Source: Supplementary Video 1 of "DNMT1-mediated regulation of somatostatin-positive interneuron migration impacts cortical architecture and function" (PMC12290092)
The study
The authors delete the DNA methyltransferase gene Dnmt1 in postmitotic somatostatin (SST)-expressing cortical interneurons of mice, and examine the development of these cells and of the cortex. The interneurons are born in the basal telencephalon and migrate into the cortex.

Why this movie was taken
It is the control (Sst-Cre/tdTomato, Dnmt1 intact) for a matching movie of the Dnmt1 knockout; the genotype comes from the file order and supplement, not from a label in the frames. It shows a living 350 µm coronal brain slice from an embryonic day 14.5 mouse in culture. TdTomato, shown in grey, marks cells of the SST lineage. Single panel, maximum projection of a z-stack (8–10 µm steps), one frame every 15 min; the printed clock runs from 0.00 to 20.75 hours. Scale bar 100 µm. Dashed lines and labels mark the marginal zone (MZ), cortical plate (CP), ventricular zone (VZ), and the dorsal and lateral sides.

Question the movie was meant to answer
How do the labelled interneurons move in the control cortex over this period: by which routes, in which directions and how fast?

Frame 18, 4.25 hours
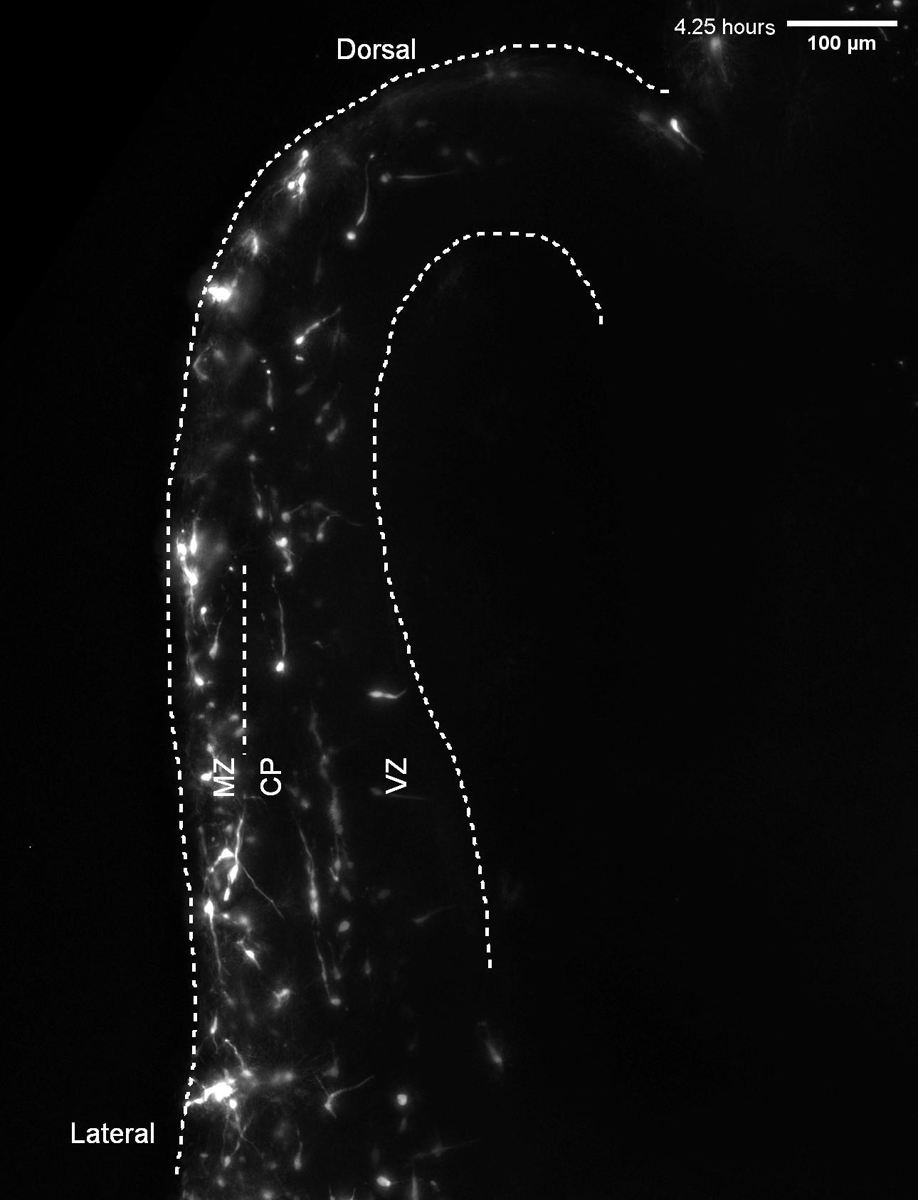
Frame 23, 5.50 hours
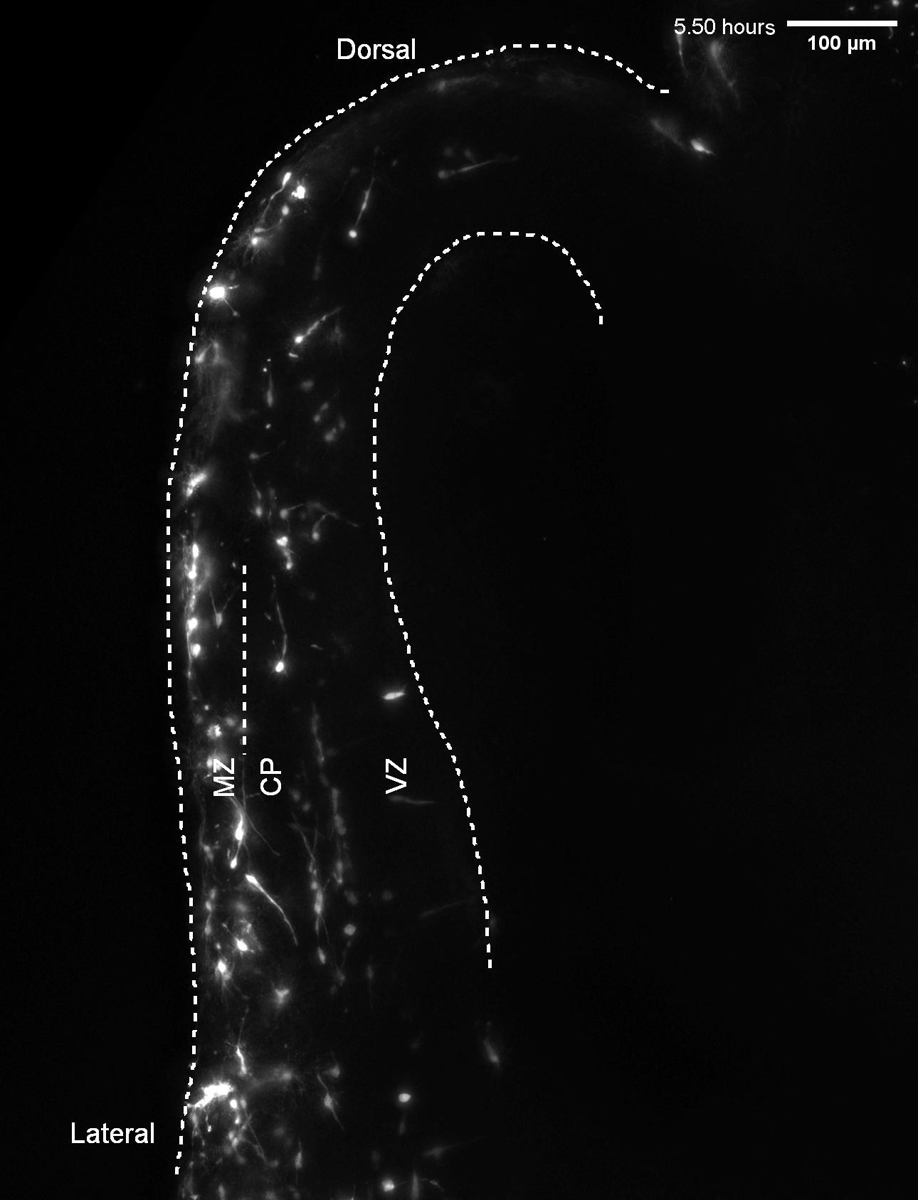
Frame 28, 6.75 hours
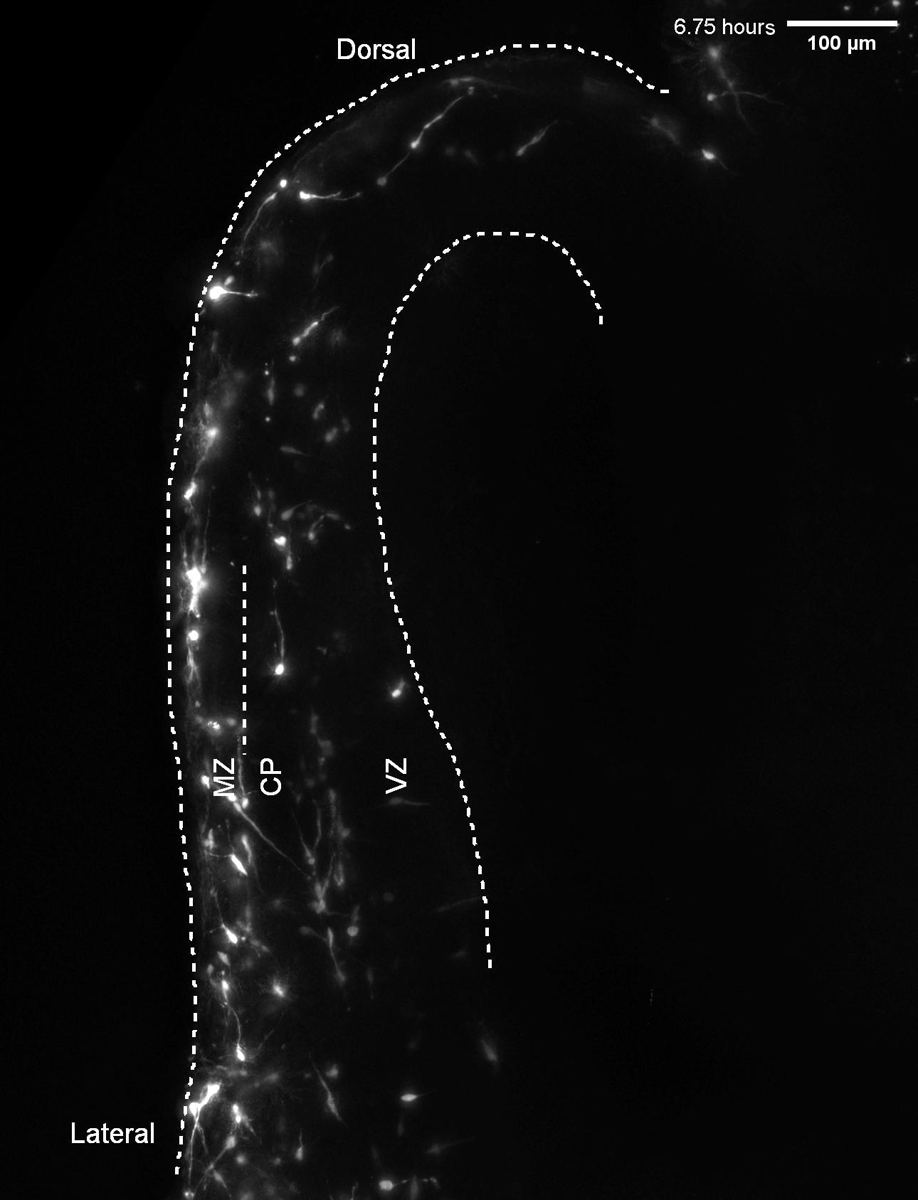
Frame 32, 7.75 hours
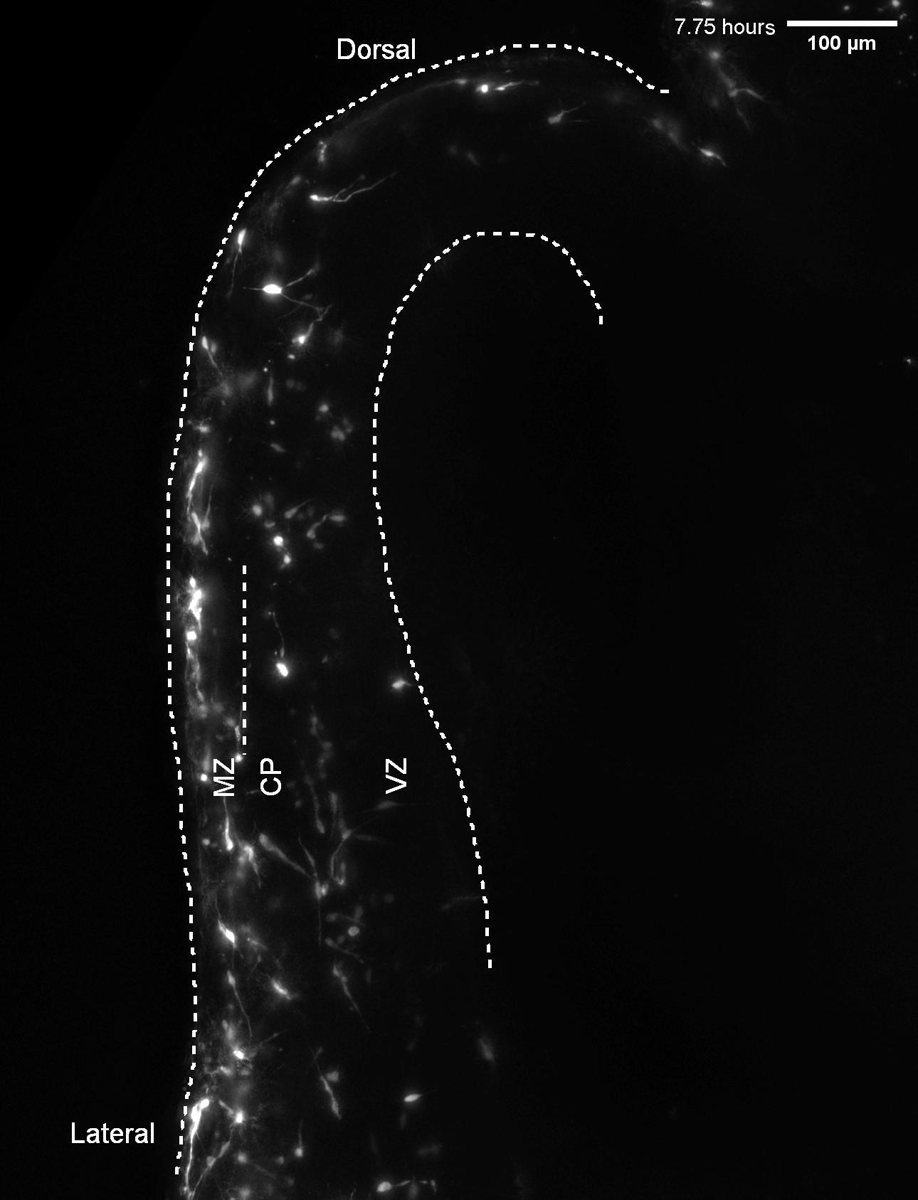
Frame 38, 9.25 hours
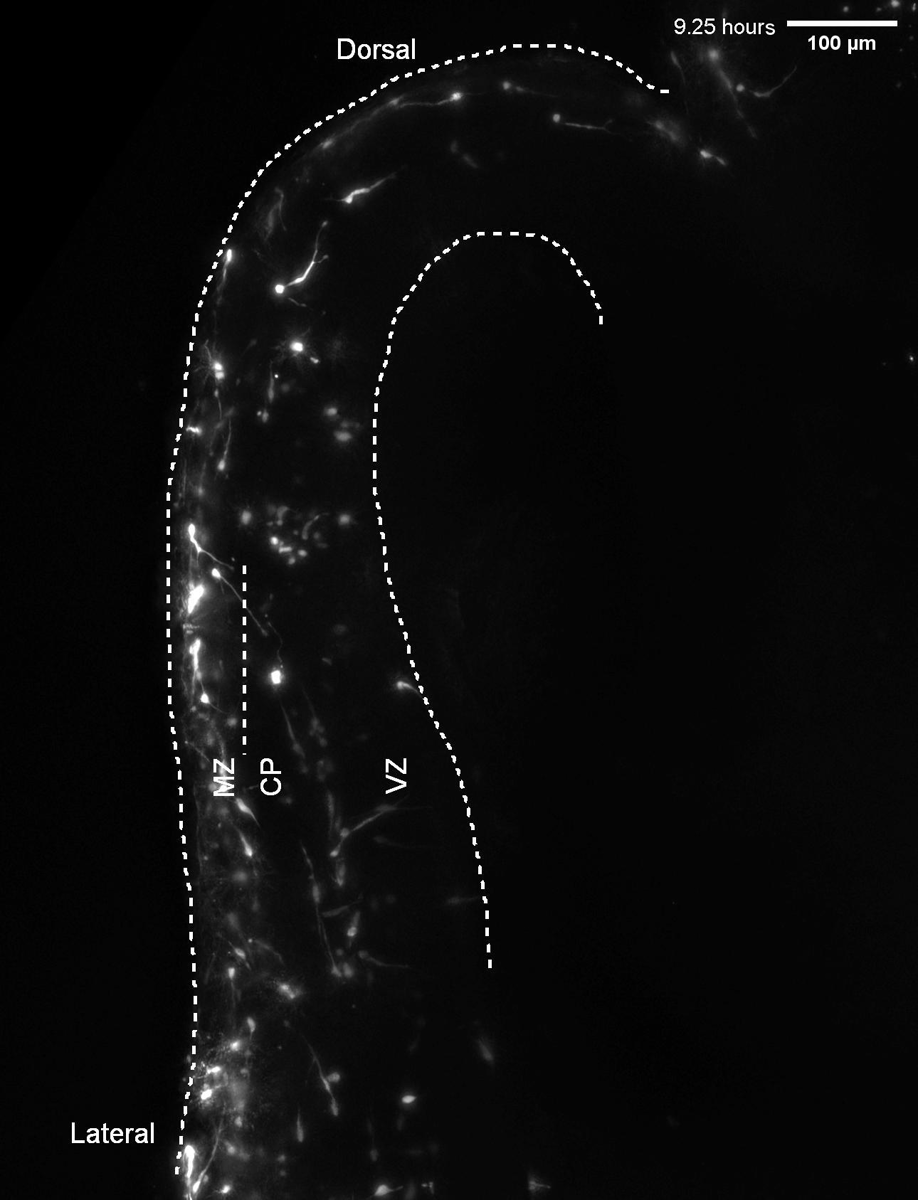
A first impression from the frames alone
Entry into the plate repeatedly takes the same oblique heading, deeper and lateral, not radial. Seen: separate episodes at about 4-5.5 h, 6.5-7.5 h, 9.25-13 h, 11-12 h and 16-20.75 h show processes, and often somata, pointing inward and laterally at a similar angle. Known: these cells are expected to turn radially and to colonise from lateral toward dorsal, so a lateral-inward course runs against their net entry direction. Early labelled processes spanning the wall farther dorsally look closer to perpendicular to the pia. Inference: an oblique substrate (axons, vessels or tilted radial fibres) or a lateral-pointing cue may guide layer switching.

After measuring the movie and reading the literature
Cells enter the cortex on one backward slant
In the lateral half of one control mouse brain slice, all seven young inhibitory neurons seen diving in from the surface layer went in on a slant pointing away from their usual destination; at least three were already travelling backward before they turned inward.

The deciding tests could not be run: glia, axons and vessels are unlabelled, and there is no second control slice. What follows describes one slice.

Interneurons arrive in the cortex from its lateral side and are expected to spread dorsally, then turn inward. The first reader saw cells entering the cortical plate on a slant pointing deeper and back toward lateral. The pixels agree. By eye, 7 of 7 cells entering from the marginal zone in the lateral half take this heading. Tracks, after drift removal, give 8 of 9, or about five separate cells. Oblique object shapes give 53 to 10, in every third of the movie, while the dorsal half gives 15 to 17. The heading is therefore regional, and not absolute: one lateral-half inward track is almost radial.

Three of the seven cells were plainly travelling lateralward in the marginal zone before their leading process forked and the body followed the inner branch. The rest are unclear. A fork that keeps the tangential heading would give the slant, without any special lateral cue. That is inference.

Other measurements temper this. Marginal-zone movement there runs both ways: 8 lateral to 20 dorsal among larger displacements, but 30 to 33 with a lower threshold. So lateralward flow does not explain the entries, yet a dorsal majority is not firm either. Entries differ from matched marginal-zone tracks at 7:0 (p=0.011), less at 5:0 (p=0.049), and not at 5:1 (p=0.19). All of this was tested after seeing the pattern.

Tilted radial fibres are unlikely from the outline, whose axis leans the other way, though the bias weakens against it (37:16). An oblique substrate remains a live rival: two successive cells used nearly the same path.

The knockout slice does not clearly repeat the slant. Its shapes are even (45 to 40), but its few inward tracks (4 to 2) cannot be told apart from control (p=0.53). No genotype claim is made.

The source paper shows exits, direction changes, speed and path length (Fig. 3; Fig. S6), not entry heading. The nearest paper opened, PMC1950908, already reports that about a fifth of interneurons move backward and some move inward, and PMC12440355 reports oblique entry. What is left is their combination at entry from the marginal zone. It is a modest new case of known behaviours, worth scoring in the authors' other slices.

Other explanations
1. Oblique substrate (axons, vessels, other SST-cell processes). For: successive cells run nearly the same path (frames 34-48, then 43-56), steep labelled chains lie at x about 310-340, and 3 of 5 outward tracks run the reverse of the slant. Needs co-stain, not available. About 0.25; compatible with the main account.
2. Projection or cut plane: a 3D direction seen in one maximum projection, one slice. Cannot be excluded. About 0.1.
3. Tilted radial fibres. Against: the computed ventricle-pia axis leans 4-8 deg the other way; the bias survives but weakens, 37:16. The drawn outline is not an image of glia. About 0.07.
4. Lateral-pointing attractive cue for all cells. Against: MZ movement is bidirectional (30:33 or 8:20). About 0.05.
5. Drift. Against: near zero after frame 20 while entries move 30-86 µm. Below 0.03.
6. Chance, few neighbouring cells following each other, and post hoc counting: inflates every p value here; the weakest entry count (5:1) is not significant.

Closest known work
Nearest: PMC1950908 (Yokota 2007, opened). E16 slices, four direction classes: about 20.7% of CP interneurons move from cortex back toward the ganglionic eminence, 13.7% toward the ventricle; authors suggest counter-migration positions cells. Same: backward and inward movement. Left as new: their combination in single cells, a shared deeper+lateral slant at MZ-to-CP entry.
PMC12440355 (KIF7, opened): wild-type cells switch from tangential to oblique/radial to enter CP; MZ cells not tracked. Same: oblique entry. Differs: no medial/lateral sign in passages read.
PMC11412908 (PAK3, opened): radial/oblique/tangential classes; branched processes give moderate turns. Differs: grafted cells, mostly deep-stream entry.
PMC3236753 (opened): P0-P3 MZ movement has no preferred direction. Same: bidirectional MZ. Differs: postnatal, no entry heading.
PMC12290092 (source, opened).

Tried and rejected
Average MZ flow as cause (bidirectional). A dorsal majority in the MZ as a firm result (threshold dependent: 8:20 at 25 µm, 30:33 at 15 µm). Genotype difference in entry heading (not shown, p=0.53; only the shape measure differs). Tilted radial axis from the outline (wrong sign). Drift (subtracted). Seeded tracking (failed; unused). Reversal from dorsalward travel in two cells (ambiguous). Literature searches found no report of this heading; Tanaka 2003/2006/2009 and Nadarajah 2002 were met only as citations, not opened.

